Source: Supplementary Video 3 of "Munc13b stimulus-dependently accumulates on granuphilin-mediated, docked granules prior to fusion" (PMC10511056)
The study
The authors use TIRF microscopy, which lights up only fluorophores close to the plasma membrane, to ask how Munc13 family proteins act in insulin granule exocytosis in mouse pancreatic beta cells, including granules docked by the Rab27 effector granuphilin.

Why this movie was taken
To follow Munc13b and granuphilin together in living cells. A beta cell line from granuphilin-knockout mice was infected with adenoviruses expressing Munc13b-Venus and Kusabira Orange-1 (KuO)-granuphilin and stimulated with 60 mM KCl to depolarise it. Three panels show the same small area: left, labelled All, the colour merge (apparently Munc13b green, granuphilin red; not stated); middle, M13b, Munc13b-Venus in grey; right, Grph, KuO-granuphilin in grey, marking granuphilin-positive granules. Insulin is not labelled, so granule fusion can only be inferred indirectly, from the granuphilin channel. Frame interval, time relative to KCl addition and scale are not given for this movie; no clock or scale bar is visible.

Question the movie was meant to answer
How do the Munc13b and granuphilin signals at a granule site behave over time during stimulation, and how do they relate to each other?

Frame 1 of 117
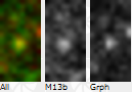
A beta cell stores insulin in dense-core granules, and this small patch of plasma membrane is where some of them wait for release. From other work, granuphilin on the granule binds Rab27a and syntaxin-1a with Munc18, docking the granule while holding it in a fusion-reluctant state. Munc13 proteins prime granules by helping open syntaxin so that SNARE complexes can assemble, and calcium entering through depolarised channels then drives fusion. High KCl supplies that depolarisation. KuO-granuphilin replaces the missing native protein, so every granuphilin spot here reports the introduced version, and the experiment asks when Munc13b-Venus is present at such a granule and whether the two signals leave together.

At the start, one granule, probably docked, sits near the centre as a compact granuphilin spot, and Munc13b is already concentrated at the same place, slightly more broadly, within the resolution of light microscopy. The association is not universal: a granuphilin-positive granule at the edge of the area has little matching Munc13b, and a diffuse Munc13b patch elsewhere has little granuphilin. Because the timing of KCl is unknown, this Munc13b could be resting occupancy or an early response. The persistent granuphilin spot suggests that the central granule has not yet fused.

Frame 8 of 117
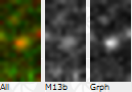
The central granule stays docked while its Munc13b rises and falls, so the two proteins appear to be held there with different stability. Granuphilin remains a compact spot in the same place throughout, somewhat brighter now than at the start, with no sign of the loss expected if the granule had fused or left. Munc13b at this site drops at once to about half its starting level, partly recovers, falls again to its lowest point, and is now back as a broad, modest patch. Even the dips stay above the surrounding membrane, so some Munc13b is probably present in every frame, but the strong enrichment at the start was not a steady level.

Probably granuphilin is anchored on the granule through Rab27a, whereas Munc13b exchanges between cytosol and membrane; in other work, a relative, Munc13-1, moves to the membrane when calcium rises and lingers there in a lipid-dependent way (PMC3775473). With so few molecules, camera noise could explain part of the flicker. The granuphilin gain may mean the granule sits slightly closer to the membrane, or be noise. Munc13b patches away from granuphilin also appear and fade, so its membrane clustering does not require a granuphilin-positive granule.

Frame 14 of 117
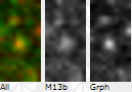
The central granule remains docked, with no sign of fusion: its granuphilin spot stays compact and in place. The small granuphilin gain noted earlier has largely held, the spot averaging nearly a fifth brighter than over the first frames, so the granule may have settled slightly closer to the membrane or gathered a little more granuphilin. Munc13b keeps varying at this site, thinning to a diffuse haze and recovering more than once, but it stays mostly above its surroundings and is now a broad patch overlapping the granule. Repeated return to the same place favours a local binding site, perhaps the docking complex or nearby lipids, that retains some Munc13b while individual molecules exchange. Random noise alone would be less likely to favour one spot, though it could still set the size of each dip.

A Munc13b patch near the lower edge of the area persists for several frames, mostly with little granuphilin, and a faint granuphilin spot now lies beside it. That could be a granule approaching the membrane or chance overlap, and one brief appearance cannot decide.

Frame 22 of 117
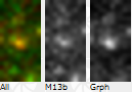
The central granule stays docked and keeps recruiting Munc13b, and the two proteins dip independently. Granuphilin weakens for a single frame early on while Munc13b holds, then recovers; Munc13b next thins to a haze mid-interval while granuphilin hardly changes, and returns a frame later as a tighter, brighter spot over the granule. Losing Munc13b for a moment therefore does not undock the granule, which supports separate anchoring of the two proteins. The tighter Munc13b could mean more molecules bound at the docking site, possibly an early step in priming, but it is within the range of earlier fluctuations. Both signals now look slightly stretched with a faint haze on one side; in a single frame this may be noise or a small granule movement, and the bright granuphilin core argues against fusion.

The Munc13b patch at the lower edge outlasts its faint granuphilin neighbour, which did not settle into a stable spot, so lasting docking there looks unlikely. Another weak granuphilin spot, above the central granule, has become dimmer and more diffuse, perhaps a loosely held granule.

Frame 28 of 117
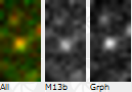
The central granule remains docked and unfused, and Munc13b has regathered over it. The stretched shape and side haze seen earlier did not develop: granuphilin returned to a compact, round spot without lasting loss, so they were probably noise or a brief granule wobble. Munc13b weakened and spread but never clearly left, then condensed over the last two frames into one rounded spot overlapping the granule, slightly offset from the granuphilin peak. This fits continued exchange at a retained binding site. Tighter clustering could favour priming, but similar peaks have already come and gone.

The edge granule keeps its granuphilin while the Munc13b beside it has largely faded, so granuphilin alone does not ensure steady Munc13b enrichment. The weak granule above the central one keeps reappearing near the same place and is now more compact, making it look less loosely held than I suggested. Munc13b patches near the lower edge still flicker without a stable granuphilin partner.

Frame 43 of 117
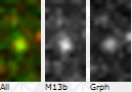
The central granule now gathers more Munc13b and keeps it, the first build-up that lasts. Munc13b shows no clear rise until the mid-thirties, when it steps up by about half and climbs further to roughly twice its early level, with dips of a frame or so that no longer reach the old range. Granuphilin does not rise with it on average, though it weakens and spreads in this frame without leaving. A granule simply moving nearer to the membrane should brighten both signals, so Munc13b is probably being recruited to the docking site, perhaps as calcium and lipids favour its membrane binding.

This could be a step toward priming, which is not itself visible. Granuphilin showed a similar broad, dim state a few frames earlier and recovered fully, so this is not yet evidence of fusion or granuphilin release. The edge granule stays bright in granuphilin with little Munc13b, so a general loss of granuphilin signal is unlikely. The weak upper granule keeps fluctuating, with Munc13b only intermittently beside it.

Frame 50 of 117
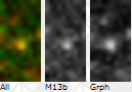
The central granule stays docked and holds a Munc13b cluster through the whole interval, a steadier occupancy than the early comings and goings. Munc13b peaks one frame after the last note, just as granuphilin returns to a bright, compact spot. It then weakens and spreads, regathers, and is now smaller and dimmer while granuphilin stays strong. The opposite balance I stressed earlier was therefore momentary: granuphilin does not leave as Munc13b accumulates, and another brief granuphilin dip also reversed within a frame.

Munc13b is probably being retained longer at the docking site while its molecules still exchange. That could keep the granule in a state competent for priming, but priming itself is not visible, and nothing here indicates fusion. The upper granule keeps its weak granuphilin after its neighbouring Munc13b fades, and the edge granule still has little Munc13b, so this sustained clustering seems specific to the central site rather than a general rise at the membrane.

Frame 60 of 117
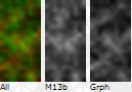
The central granule abruptly loses its docked appearance, the first plausible fusion in this movie. Its Munc13b has already eased from the peak reached before this interval but stays above the early level; it dips, regathers, and forms two tight, one-frame clusters separated by a fade, neither as strong as that peak. Granuphilin then nearly halves for one frame, returns as a broader spot, and collapses in the next frame to a faint streak. Munc13b opens out at the same time into a wide haze and loses less at the site itself. The granuphilin level just outside the old spot begins to rise as the spot is lost.

That outward rise is what fusion should produce: the granule membrane merges with the plasma membrane and its proteins can spread sideways, whereas a granule retreating into the cytosol would simply dim. Probably the earlier Munc13b build-up helped prime it, by helping open syntaxin for SNARE assembly. The earlier dips left granuphilin anchored.

Without an insulin label, undocking remains possible. In related work granuphilin does leave fusing granules, but on average only about half is gone a minute later (PMC4817151), so this loss is unusually fast and complete. The edge and upper granules also look dimmer, so a brief focus change could contribute. Near the lower edge, granuphilin forms a recurring patch that was not there earlier, perhaps a loosely held granule.

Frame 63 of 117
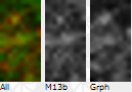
The central granule has not come back, and its granuphilin is now found around the empty site, which makes fusion more likely. No compact granuphilin spot re-forms there, but the level in the surrounding membrane has climbed, by roughly 40% just outside the old spot and less farther away, and the patch as a whole carries slightly more granuphilin signal than before the loss. Granuphilin spreading from a fused granule into the plasma membrane explains this well. A granule pulling back into the cytosol would take its signal with it. Munc13b also spreads as a broad band, but fades from the site gradually over these frames, whereas granuphilin was gone from it at once.

The upper granule sharpens again and brightens in granuphilin, and the edge granule reappears, which argues against the focus change I considered.

The upper granule briefly gains a clear Munc13b cluster, which then fades and shrinks while granuphilin stays. This resembles the early turnover at the central site: Munc13b can visit a granule without immediate release, so a brief visit is probably not sufficient for fusion. The granuphilin patch near the lower edge changes shape from frame to frame but is still there, more like a loosely held granule than a docked one.

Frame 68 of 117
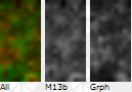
The central site stays empty of a docked granule, which strengthens the case for lasting loss. The granuphilin that appeared around it remains as a broad, uneven haze, only slightly lower than before and still well above its level while the granule was docked. The specks within it are weak and change position each frame, so no replacement granule has docked. A haze that outlasts the spot in this way fits granuphilin spreading through the membrane after fusion better than a granule moving away. Munc13b lingers as a shifting, diffuse patch, no longer gathered into a tight cluster. That fits a high local concentration needing the granule or its docking complex, although loose membrane binding can continue without it.

The upper granule regains Munc13b for about a frame, so the fading I noted was not final. Munc13b then drops while granuphilin becomes compact and bright, again showing separate turnover. Granuphilin next broadens and dims until it is barely visible. This gradual loss lacks the strong Munc13b build-up seen at the central site, so the granule may be moving away from the membrane; fusion is less supported. The edge granule also dims in the latest frame, after recovering from an earlier dip, so fluctuation or focus may contribute.

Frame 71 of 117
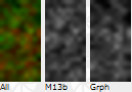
The central site still has no docked granule, so its loss has lasted well beyond the brief granuphilin dips seen before the collapse. Granuphilin there rearranges from frame to frame, but as a haze it remains raised across the surrounding membrane, while the lingering Munc13b patch breaks up within a frame into small, scattered patches that do not regather over the site. Munc13b therefore disperses sooner than granuphilin. Granuphilin may stay longer because it remains bound to Rab27a in the merged membrane, whereas Munc13b, without a granule and its docking complex, is no longer held in one place. This fits fusion, though insulin release itself is not seen.

The edge granule regains its granuphilin and then weakens again, with little matching Munc13b. It has become fainter than at the start, partly because the haze around it is brighter, so it may be loosening; its slow fading is unlike the abrupt central loss, which bleaching cannot explain. The upper granule does not re-form a stable spot: weak granuphilin appears nearby, fades and returns faintly, so it may be loosely held or gone. The granuphilin patch near the lower edge, partly ringed by Munc13b when last seen, now fades after recurring for many frames, probably a loosely held granule leaving.

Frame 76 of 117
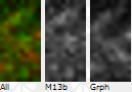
The central site still has no docked granule. Granuphilin gathers there weakly and, for one frame, overlaps a returning Munc13b patch, but neither condenses and the granuphilin thins out again. Munc13b then reappears as loose, shifting patches, probably transient membrane binding without a granule to hold it.

The upper site changes more. Weak granuphilin persists there through the last several frames, and Munc13b concentrates over it in the last two, first tightly and then more broadly. That weakens my suggestion that this granule might be gone: it may be held loosely, or a new one may be arriving. Its granuphilin is fainter than the central granule's was, and such Munc13b visits have ended without release before.

Below the central site, on the side of the edge granule, a granuphilin patch persists and becomes more distinct with little Munc13b, possibly a granule approaching the membrane. If it docks, granuphilin would have come first. The edge granule dims and then brightens again, so it remains in place.

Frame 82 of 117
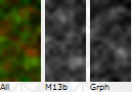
The central site stays without a docked granule. A band of granuphilin crosses near it for one frame and then breaks up, and Munc13b there remains loose.

The upper site still shows repeated but unstable pairing. Munc13b tightens over weak granuphilin, disperses while granuphilin persists as a broader patch, and then both briefly form compact, overlapping spots before spreading again. In the latest frame Munc13b remains but the granuphilin lies off to one side. A loosely tethered granule, or successive short visits, would explain this better than firm docking; the brief paired peak is too weak and short to suggest fusion.

The granuphilin patch below the central site vanishes within a frame, so the steady approach I suggested is not supported. A compact spot is back nearby, with a broad Munc13b patch beside rather than over it, possibly a new visit. The edge granule smears, weakens, returns, then is no longer distinct in the last two frames; it has recovered from dips before, so release cannot be inferred.

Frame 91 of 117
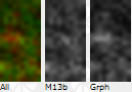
The patch of membrane now holds no clearly docked granule, and granuphilin and Munc13b mostly appear and disperse separately. The granuphilin spot below the central site spreads into a band, weakens and is lost, while the broad Munc13b patch beside it breaks up; it was therefore a short visit or fluctuation, not docking. A small granuphilin spot beside the centre is no more durable.

At the upper site, Munc13b spreads, condenses once more, then fades, without a matching stable granuphilin spot. This probably reflects transient membrane binding, and makes a granule still tethered there less likely than I suggested. The edge granule does not return as a stable spot, so it may have left, though release cannot be inferred.

In the latest frame granuphilin forms an elongated patch reaching the central site, with a short Munc13b streak at its end. A granule could be arriving, but similar bands have broken up within a frame, so the central loss still stands.

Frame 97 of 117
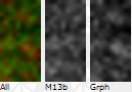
No granule docks at the central site: the elongated granuphilin patch that reached it breaks up within a frame, and Munc13b there stays loose, with no tight cluster re-forming.

Granuphilin instead recurs beside and slightly below the centre over the last five frames, shifting a little, dimming once, and now forming a broad patch. This could be a granule hovering near the membrane, probably loosely tethered, but an earlier patch that seemed to be approaching vanished. Munc13b is not clearly enriched over it, so if a granule is arriving, granuphilin is present before any Munc13b build-up.

At the upper site, granuphilin condenses again for about three frames, with Munc13b faintly beside it only in the first, then spreads into haze. I may have discounted a granule there too soon, although a short new visit would look the same. Neither site shows the lasting Munc13b build-up, abrupt loss of granuphilin and outward spread that made fusion plausible at the centre.

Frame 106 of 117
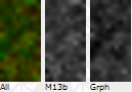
The membrane patch still holds no docked granule, and the possible granule hovering beside and below the centre is not confirmed: its broad granuphilin patch disperses almost at once and does not settle there again. It was probably a brief visit or fluctuation. At the upper site granuphilin gathers once more for about a frame without a matching Munc13b cluster, then returns to haze, so stable tethering there is unlikely too.

Munc13b continues to reach the membrane without a docked granule. It forms a fairly strong patch near the lower edge that weakens within a frame, then a broad haze around the centre over the last few frames, with only weak granuphilin. This fits loose, reversible membrane binding, with no tight clustering like that before the central loss. A small granuphilin spot low in the area is new in the latest frame and too brief to call docking. The granuphilin haze that rose around the centre when its granule was lost has now subsided to about the level seen before the loss, so granuphilin has probably diffused out of this patch or returned to the cytosol, with bleaching a possible contributor.

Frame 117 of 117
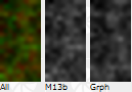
The membrane patch ends without a stably docked granule, and the central site has not been refilled. A clear granuphilin spot appears near the upper site at the start of this interval and fades over the next frame, with little Munc13b. Granuphilin comes closest to a lasting arrival near the lower edge, where a strong, broad patch appears, drops to faint haze, returns as two patches and fades again. These are probably granules briefly reaching the evanescent field without being captured, and Munc13b does not build up over them. The small low spot from the last note broadens and is lost, so it was not docked. A compact granuphilin spot beside the centre and a broad one near the upper site are present in the last frame, too late to judge.

Munc13b stays scattered in short-lived patches, as expected for loose membrane binding. The return of bright granuphilin shows that bleaching is not hiding visitors. Across the movie, only the central granule combined sustained docking, a lasting Munc13b build-up, and an abrupt granuphilin loss with spread into the surrounding membrane. That favours fusion after Munc13b recruitment, but without an insulin label release itself is not shown.

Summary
Granuphilin docks insulin granules at the beta cell membrane but holds them reluctant to fuse, while Munc13 proteins, in other work, open syntaxin so that SNARE complexes can form. Times are frame numbers, since no interval is given; closely related work acquired every 103 ms (PMC9988257), which would make the clip about 12 s long.

From frame 1 to the late 50s, one central granule stays docked: granuphilin holds its position despite brief dips. Munc13b fluctuates around a modest level until about frame 35, then steps up, peaks at about twice the early level in frames 40 to 44, and eases back while staying raised to frame 57. Granuphilin does not rise with it. Between frames 57 and 61 the granuphilin spot flickers, broadens and collapses. Granuphilin then rises in the surrounding membrane, most near the vacated site, and this haze subsides by about frame 100. Munc13b spreads too, and fades from the site over several frames. No granule stably redocks there by frame 117.

The edge granule keeps granuphilin with little Munc13b, weakens slowly from about frame 46 and is lost after frame 80. The upper granule is weak and its Munc13b comes and goes. Later visitors are brief. Fusion of the central granule is probable but unproven.

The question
The movie answers this largely for one granule. Granuphilin is there first and is the steadier signal; Munc13b overlaps it from the start, and builds up over the docked granule about 25 frames before the loss, with its peak about 16 frames before (frames 36 to 60). Granuphilin then leaves the site within one or two frames while Munc13b disperses more slowly (frames 60 to 68). The rise of granuphilin around the site (frames 59 to 72) suits membrane merger better than undocking, which should remove signal. In two companion movies with labelled insulin, a granule's insulin disappears at almost the same frame (60 to 63), so the clips were probably all aligned to a release event. This sequence suits Munc13b recruitment to a granuphilin-docked granule before fusion. However, it is one event and insulin is unlabelled here. Without KCl timing or an unstimulated comparison, the movie cannot show that stimulation causes the recruitment.

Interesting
1. Munc13b peaks well before the loss and is already declining when it comes (frames 40 to 57). In one companion movie, Munc13b at an insulin granule also rises, falls and is lower when the insulin disappears; in the other, an insulin granule is lost with little Munc13b. Munc13b may act in priming and not be needed at its peak for the final step. Confidence is moderate for the order, low for the role. Test: align Munc13b to insulin-verified fusions across many granules, with and without granuphilin.

2. Granuphilin spreads into the surrounding membrane when the central spot is lost, and lingers longer than Munc13b (frames 59 to about 100). It may stay bound to Rab27a in the merged granule membrane. Confidence is moderate for the spread, low for the cause. Test: image Rab27a and a granule membrane protein alongside granuphilin during verified fusions.

3. Near the lower edge, Munc13b gathers early with little granuphilin (frames 1 to 34), then weakens as a loose granuphilin patch recurs there (about frames 49 to 68). It could mark a lipid-rich membrane patch, or granules lacking granuphilin. Confidence is moderate that the two differ in time, low about identity. Test: add insulin or phogrin and phosphoinositide labels, and image a calcium-binding mutant of Munc13b.

